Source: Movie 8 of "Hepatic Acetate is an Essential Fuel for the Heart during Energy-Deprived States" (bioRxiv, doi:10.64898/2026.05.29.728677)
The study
The authors isolate primary cardiomyocytes from newborn mice (postnatal day 1-3), limit their fuel supply, add single metabolites, and record spontaneous beating under an inverted microscope. They also silence Acss1, a mitochondrial enzyme that makes acetyl-CoA from acetate, with siRNA.

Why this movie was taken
It is one condition of the Acss1 knockdown experiment. These cells received non-targeting control siRNA (siCtrl), so Acss1 is not silenced. They were cultured for 24 h in glucose-free medium with 40 µM etomoxir, used to block fatty acid use, plus acetate (dose not given for this movie). Single panel, transmitted light, no fluorescent marker. Some fibroblasts may remain, because cardiomyocytes were only enriched by pre-plating. The printed clock runs from 00:00:00 to 00:00:15, read here as 15 s over 131 frames. Scale bar 20 µm.

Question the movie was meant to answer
Do control cells beat spontaneously in this medium, and if so, where in the field, how often and how regularly?

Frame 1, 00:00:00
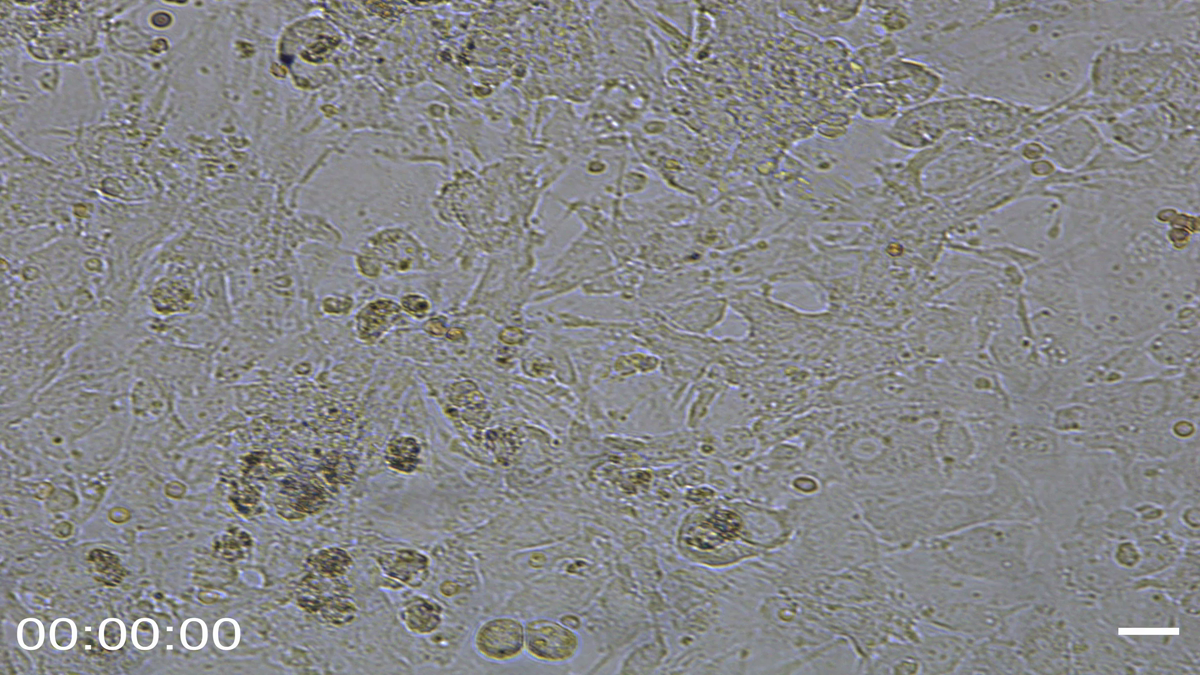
These are heart muscle cells from newborn mice, which can beat without a nerve or external pacemaker. In such cells, spontaneous depolarization opens L-type calcium channels, ryanodine receptors release more calcium from the sarcoplasmic reticulum, and myosin pulls on actin; gap junctions can pass the beat to neighbours. ATP powers the cross-bridges, the SERCA pumps that allow relaxation, and the sodium pumps that maintain excitability, so beating is a sensitive but indirect readout of energy supply.

Here glucose is absent and etomoxir should block CPT1, which admits long-chain fatty acids to mitochondria. Acetate bypasses both routes: Acss1, left intact by the control siRNA, can convert it to acetyl-CoA for the TCA cycle. The movie asks whether these cells beat; amino acids or stored glycogen might also contribute.

After 24 h, many cells remain attached and spread in a nearly continuous layer with a few bare gaps, so much of the culture has kept its structure. Dark, granular, rounded cells and clusters sit among them, probably stressed or dying, although isolation damage could look the same. Without a marker, thin, flat cells could be cardiomyocytes or fibroblasts. A single frame cannot reveal contraction, so whether, where and how regularly they beat remains open.

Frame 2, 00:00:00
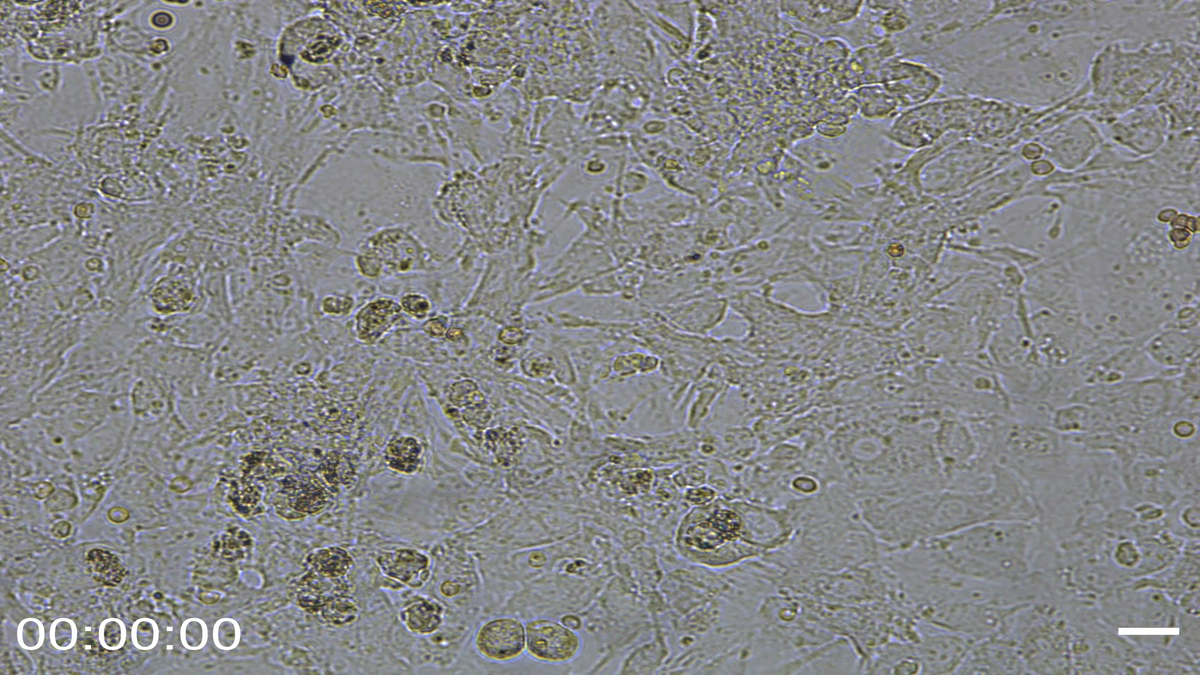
One patch of cells already deforms within about 0.1 s of the start, which is fast enough for a heart-muscle twitch. In the upper left, the cells bordering a large smooth area are drawn away from it by a little under 1 µm, and a small ring-like body beside the large granular cluster at lower left is carried about 2 µm toward the cluster. Most other cells, including those around the two small bare spaces right of centre, keep their positions to within a fraction of a micrometre. The whole image also becomes sharper here, but a focus change would not move one patch sideways and leave its neighbours in place.

Myosin-driven shortening of cardiomyocytes in or under that patch is the likeliest cause, with the ring-like body, probably a loose cell, riding passively. One step cannot tell the rise of a contraction from the tail of a relaxation, and a single shift is not yet a beat. Whether acetate supports it is undecided.

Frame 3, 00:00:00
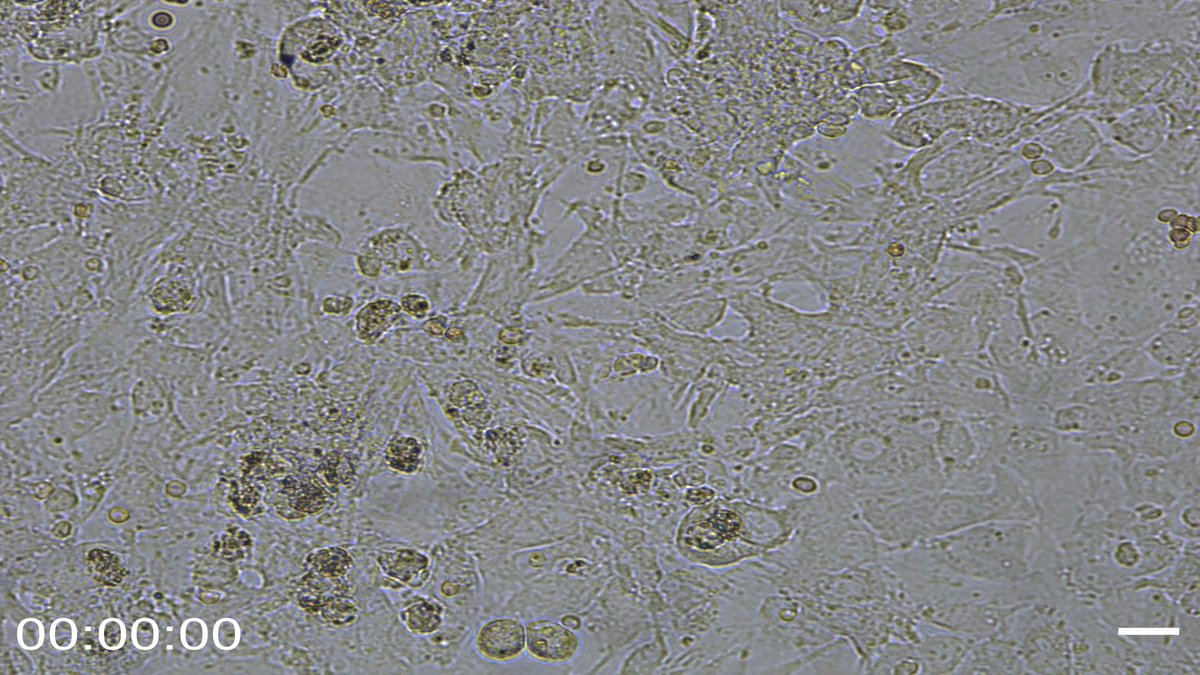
The deformed patch relaxes. The upper-left cells that had been displaced by just under 1 µm are back where they started, and the ring-like body beside the granular cluster has returned to within about 1 µm of its first position. Pull and release were therefore completed in about a quarter of a second, as expected when SERCA and sodium-calcium exchange clear calcium, cross-bridges let go and stretched neighbours recoil. Drift in the medium would not bring the body back to the same place, so it is probably tethered to, or resting on, cells that move.

The rest of the spread layer is at its resting length: cells around the bare spaces right of centre and the dark clusters hold still. One small reversible movement makes a local twitch likely, but says nothing yet about rhythm or about how far the beat spreads. It also does not show which fuel paid for it.

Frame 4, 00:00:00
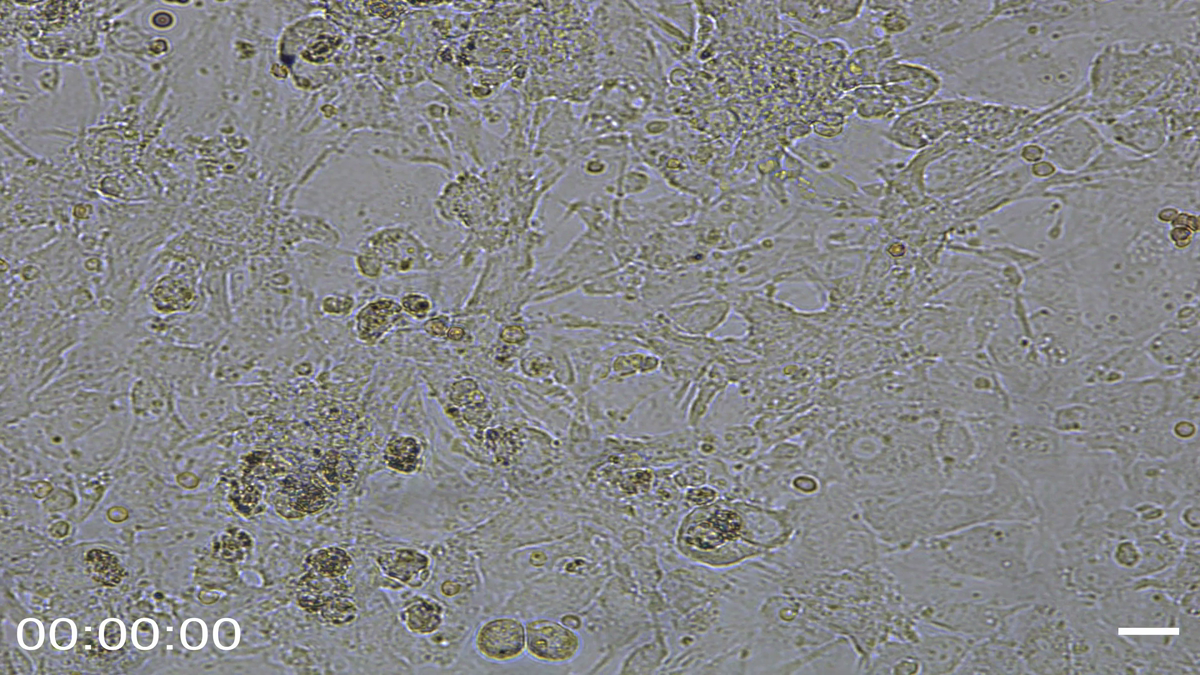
The culture now beats as a network: cardiomyocytes shorten across most of the layer at the same moment. Within about 0.1 s, cells in the upper right, around the two bare spaces right of centre, in the centre, in the upper left and along the lower edge are all displaced by roughly 0.5-1.2 µm, and the ring-like body beside the lower-left cluster is pulled about 4 µm toward it. Right of centre the oval space narrows along its length and the apex of the triangular space is drawn toward it. Smooth areas at lower right stay still, which rules out movement of the whole dish or the camera.

Such fast, simultaneous strain at distant places fits action potentials shared through gap junctions and calcium release followed by cross-bridge cycling in many cells. Mechanical pull can carry the movement into passive neighbours, so some moving cells may be fibroblasts. One step shows shortening but not its release, and acetate's contribution remains untested here.

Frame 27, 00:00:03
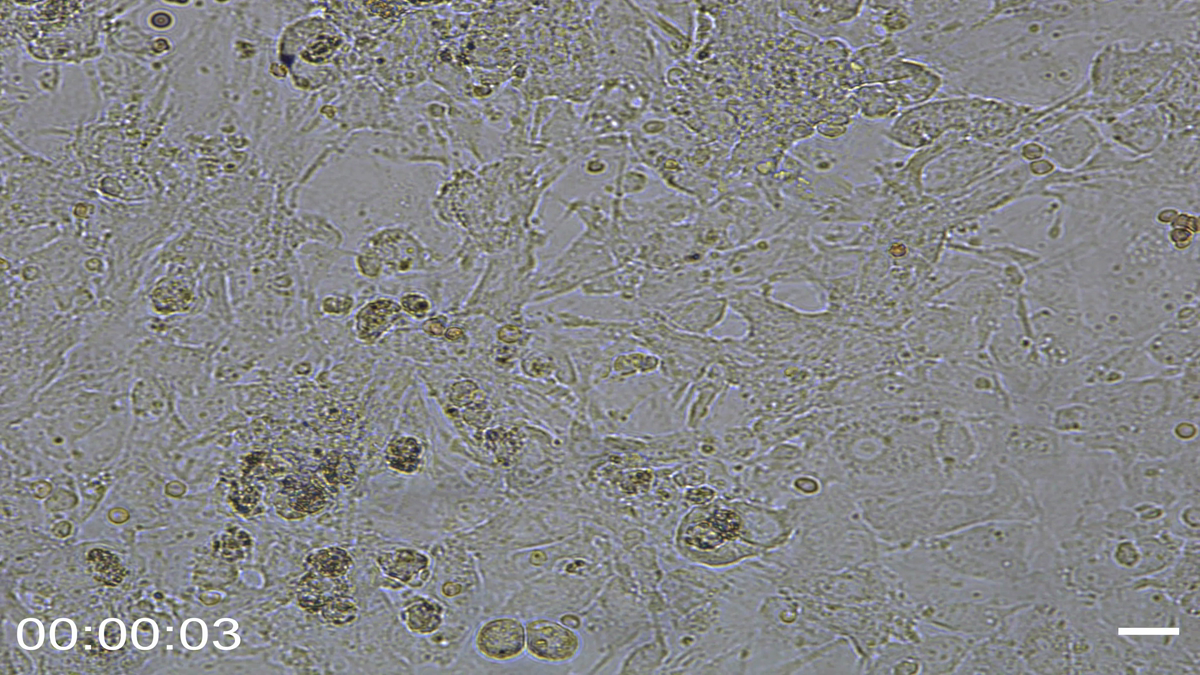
The culture beats repeatedly and over most of the field. In the 2.7 s since the first network-wide contraction, about seven more have occurred, some 0.24-0.48 s apart, and each is over in about one or two sampled moments. The same regions shorten each time: the granular mass in the upper right, the cells around the bare spaces right of centre, the central and upper-left patches and the lower edge move by about 0.5-1.5 µm and return. Beside the lower-left cluster the tethered body is pulled up to 5-6 µm and springs back, blurring on the way because it probably also moves in depth.

Recurrence in distant patches at nearly the same instant points to electrical coupling rather than many independent twitchers. One beat near 2.3 s was visible only in the lower half, probably because so brief a twitch fell between samples elsewhere, though local conduction failure is possible. Cells have returned to resting length at 3 s, so relaxation keeps pace. This Acss1-competent culture can evidently power contraction in acetate medium; acetate's own share needs comparison.

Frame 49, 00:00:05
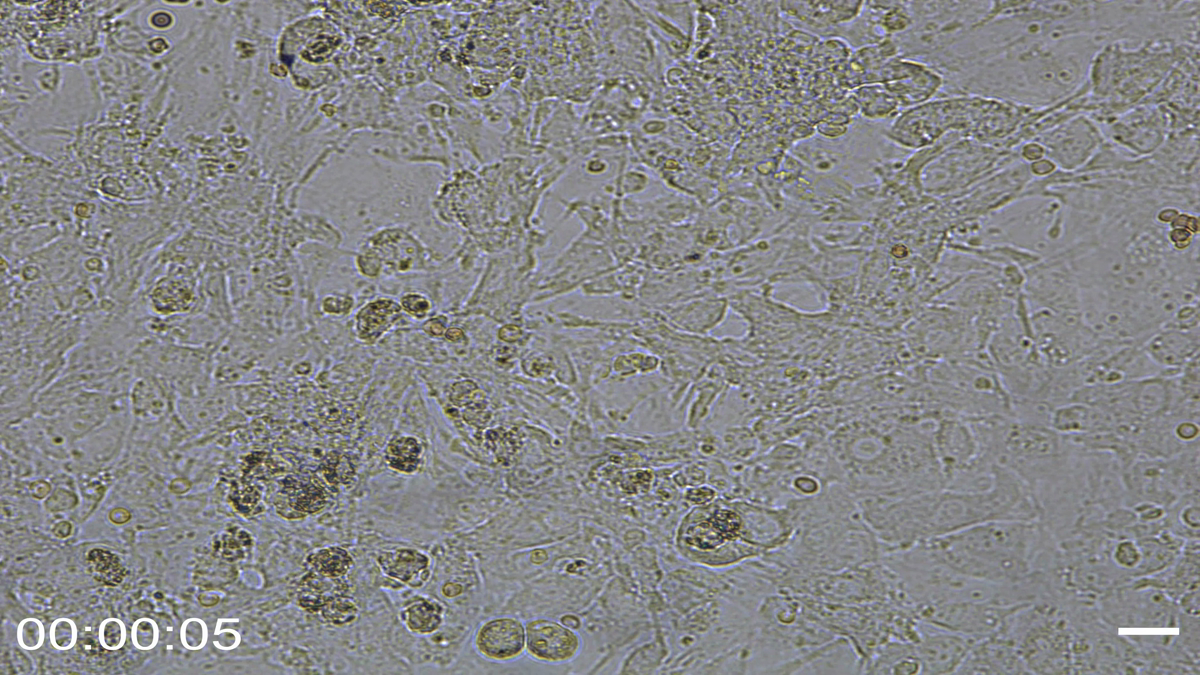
The network keeps its fast rhythm. Between 3 and 5.8 s about seven or eight further beats pass, most of them 0.24-0.36 s apart, and the latest has just relaxed. At its peak the cells around the two bare spaces right of centre, the central and upper-left patches and the lower edge were all shortened together, by about 1 µm, while the tethered body beside the lower-left cluster was jerked about 6 µm toward it and had covered most of the way back a tenth of a second later. The larger excursion of that body does not mark the only beating site: it is loosely held and exaggerates the movement of the thin tissue beneath it.

Two pauses near 4.5 and 4.9 s are longer than the rest in some regions, and a small twitch in the upper-left patch partly fills the first. That could be a beat that failed to spread, or one too brief to be sampled elsewhere. Bare spaces, contacts and resting positions are unchanged between beats, so there is no contracture of the kind slow calcium removal or ATP failure could cause. The control cells are sustaining contraction and relaxation in this medium.

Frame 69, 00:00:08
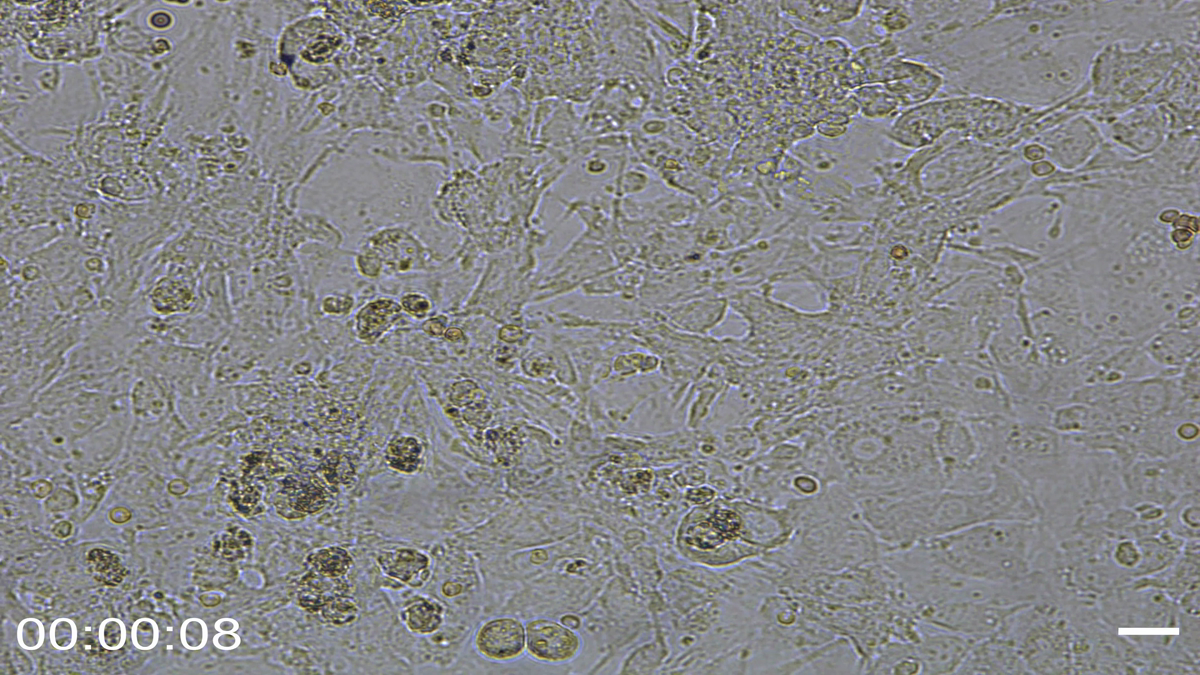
The cells have just relaxed from another network-wide beat, about the eighth since 5.8 s, so the rate holds near three per second with no rundown. In the last third of a second the upper-right mass, the cells around the bare spaces right of centre and the left-hand patches shortened by about 1-1.5 µm and returned, and the tethered body at lower left was carried about 6 µm and released. The lower cells peaked slightly before the upper-left patch, which fits a beat reaching the patches a few hundredths of a second apart, or slower shortening in the upper left.

Each patch comes back to the same resting position. Incomplete relaxation, from slow calcium removal or unreleased cross-bridges, would leave the tissue and the tethered body creeping inward, and they do not. After 24 h in this medium, beating at this rate implies continuing ATP supply for cross-bridges, SERCA and the sodium pump. Acetate oxidation through Acss1 is a plausible source, as are amino acids, so this movie alone cannot assign it.

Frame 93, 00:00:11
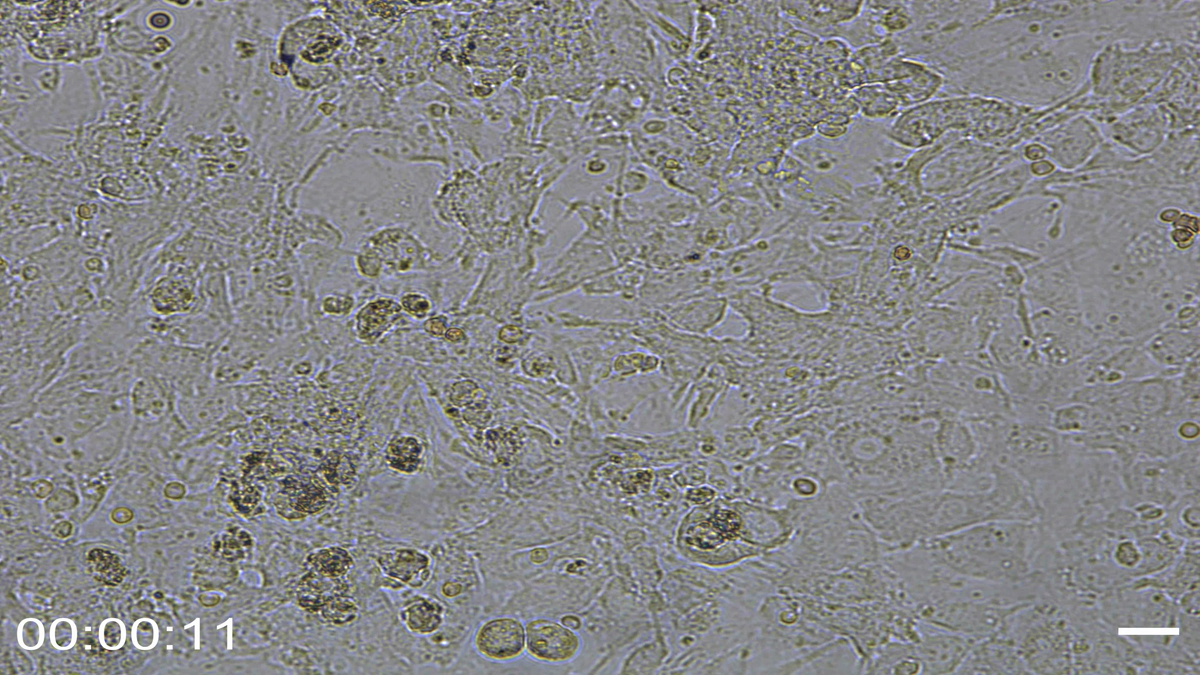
Beating continues at an unchanged pace, with about eight more contractions between 8.2 and 11 s. The last of them falls in the quarter of a second before 11 s: the lower cells shorten first, the upper-left patch follows at the next sampled moment, and the tethered body at lower left blurs, is displaced by 2-3 µm and returns. Movement around the bare spaces right of centre is less than half its usual size in this beat, probably because the peak fell between samples there, although weaker local shortening is possible.

The size of the full beats, about 1 µm in most patches, matches that of the first seconds, and the bare spaces reopen each time. Force and relaxation are therefore not visibly failing as calcium and cross-bridges keep cycling, which fits a matched ATP supply but does not identify acetate as its source.

A few small, tinted bodies, probably leftover erythrocytes, shift by about 1 µm in one direction without returning, which is passive drift rather than contraction.

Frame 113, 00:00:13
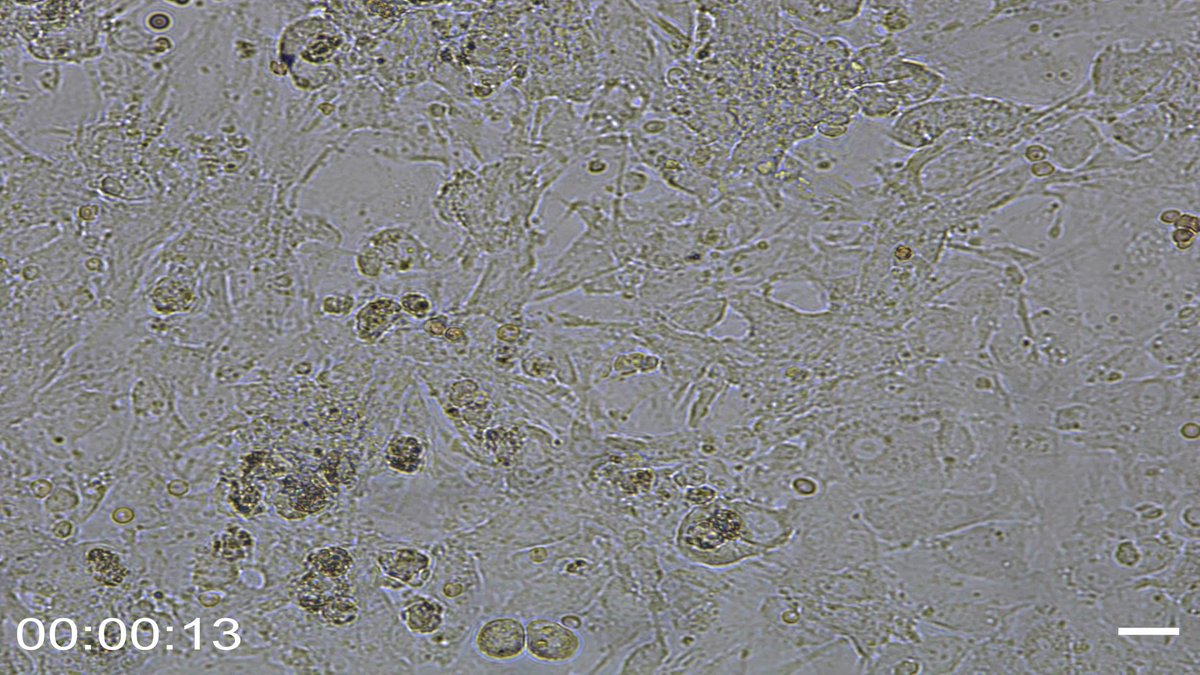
The network beats seven more times between 11 and 13.4 s, now about every 0.36 s and at its steadiest. The last beat is captured close to its peak. Around the triangular and oval spaces right of centre the membranes and a small dark body are drawn about 1.3 µm sideways and are back a tenth of a second later, and at the same moment the upper-right mass, the central and upper-left patches and the lower cells are all shortened too. The tethered body at lower left is pulled about 5-6 µm in this same beat. This is therefore one shared contraction rather than a weak twitch at an isolated second site.

Nearly equal intervals suggest that one dominant pacemaker region drives the layer, with gap junctions carrying its action potential; where it lies cannot be told at this sampling. The layer returns to resting length each time, without retraction or detachment, so calcium removal and cross-bridge release keep up. ATP is probably adequate; its source remains unassigned.

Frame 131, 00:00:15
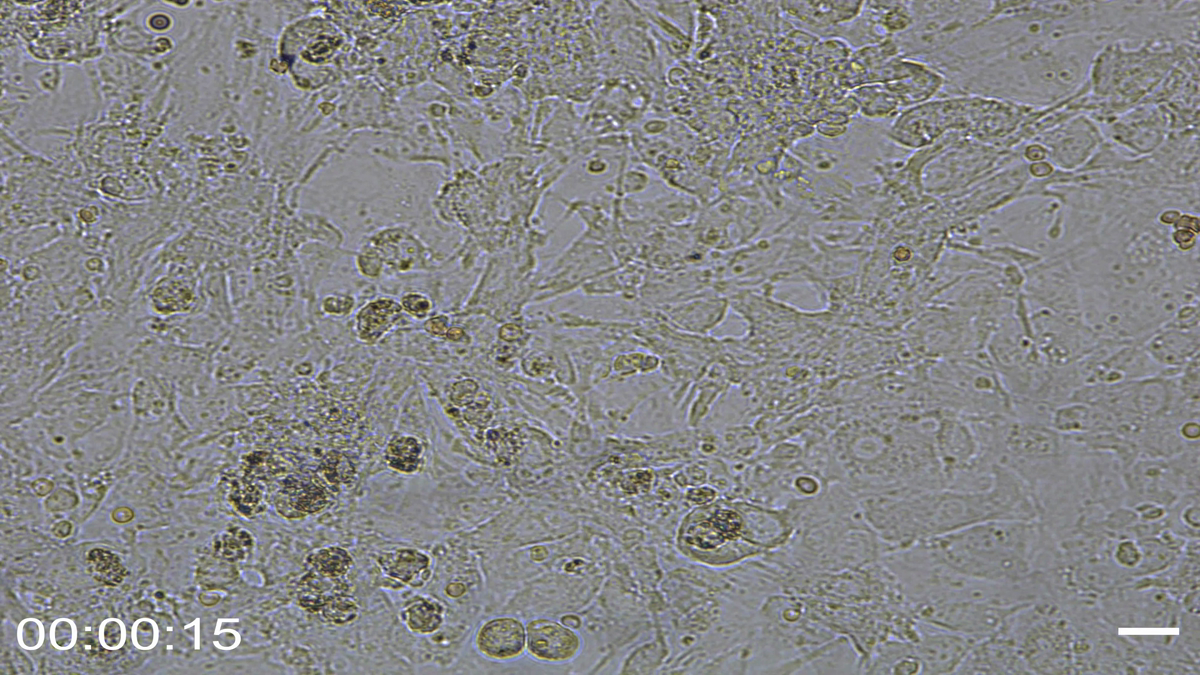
The culture is still beating when the recording ends, and a contraction is under way in its final moment. About a quarter of a second earlier a full beat shortened the cells around the bare spaces right of centre, the upper-right mass, the central and left-hand patches and the lower edge by about 1 µm and carried the tethered body about 6 µm; all were relaxed a tenth of a second later. Now cells near the lower edge have shortened again and the tethered body blurs, while the upper-left patch is still at rest and the upper right has barely moved. The lower cells therefore probably lead this beat.

Six or seven beats fall between 13.4 s and the end, with one irregular group near 14 s and no loss of size. The Acss1-competent cells thus beat spontaneously throughout, at nearly three per second and largely together, with complete relaxation between beats. Smooth areas at lower right that never move may contain fibroblasts or uncoupled cells. Acetate oxidation could support the beating, but only matched cultures without acetate or with Acss1 silenced can test that.

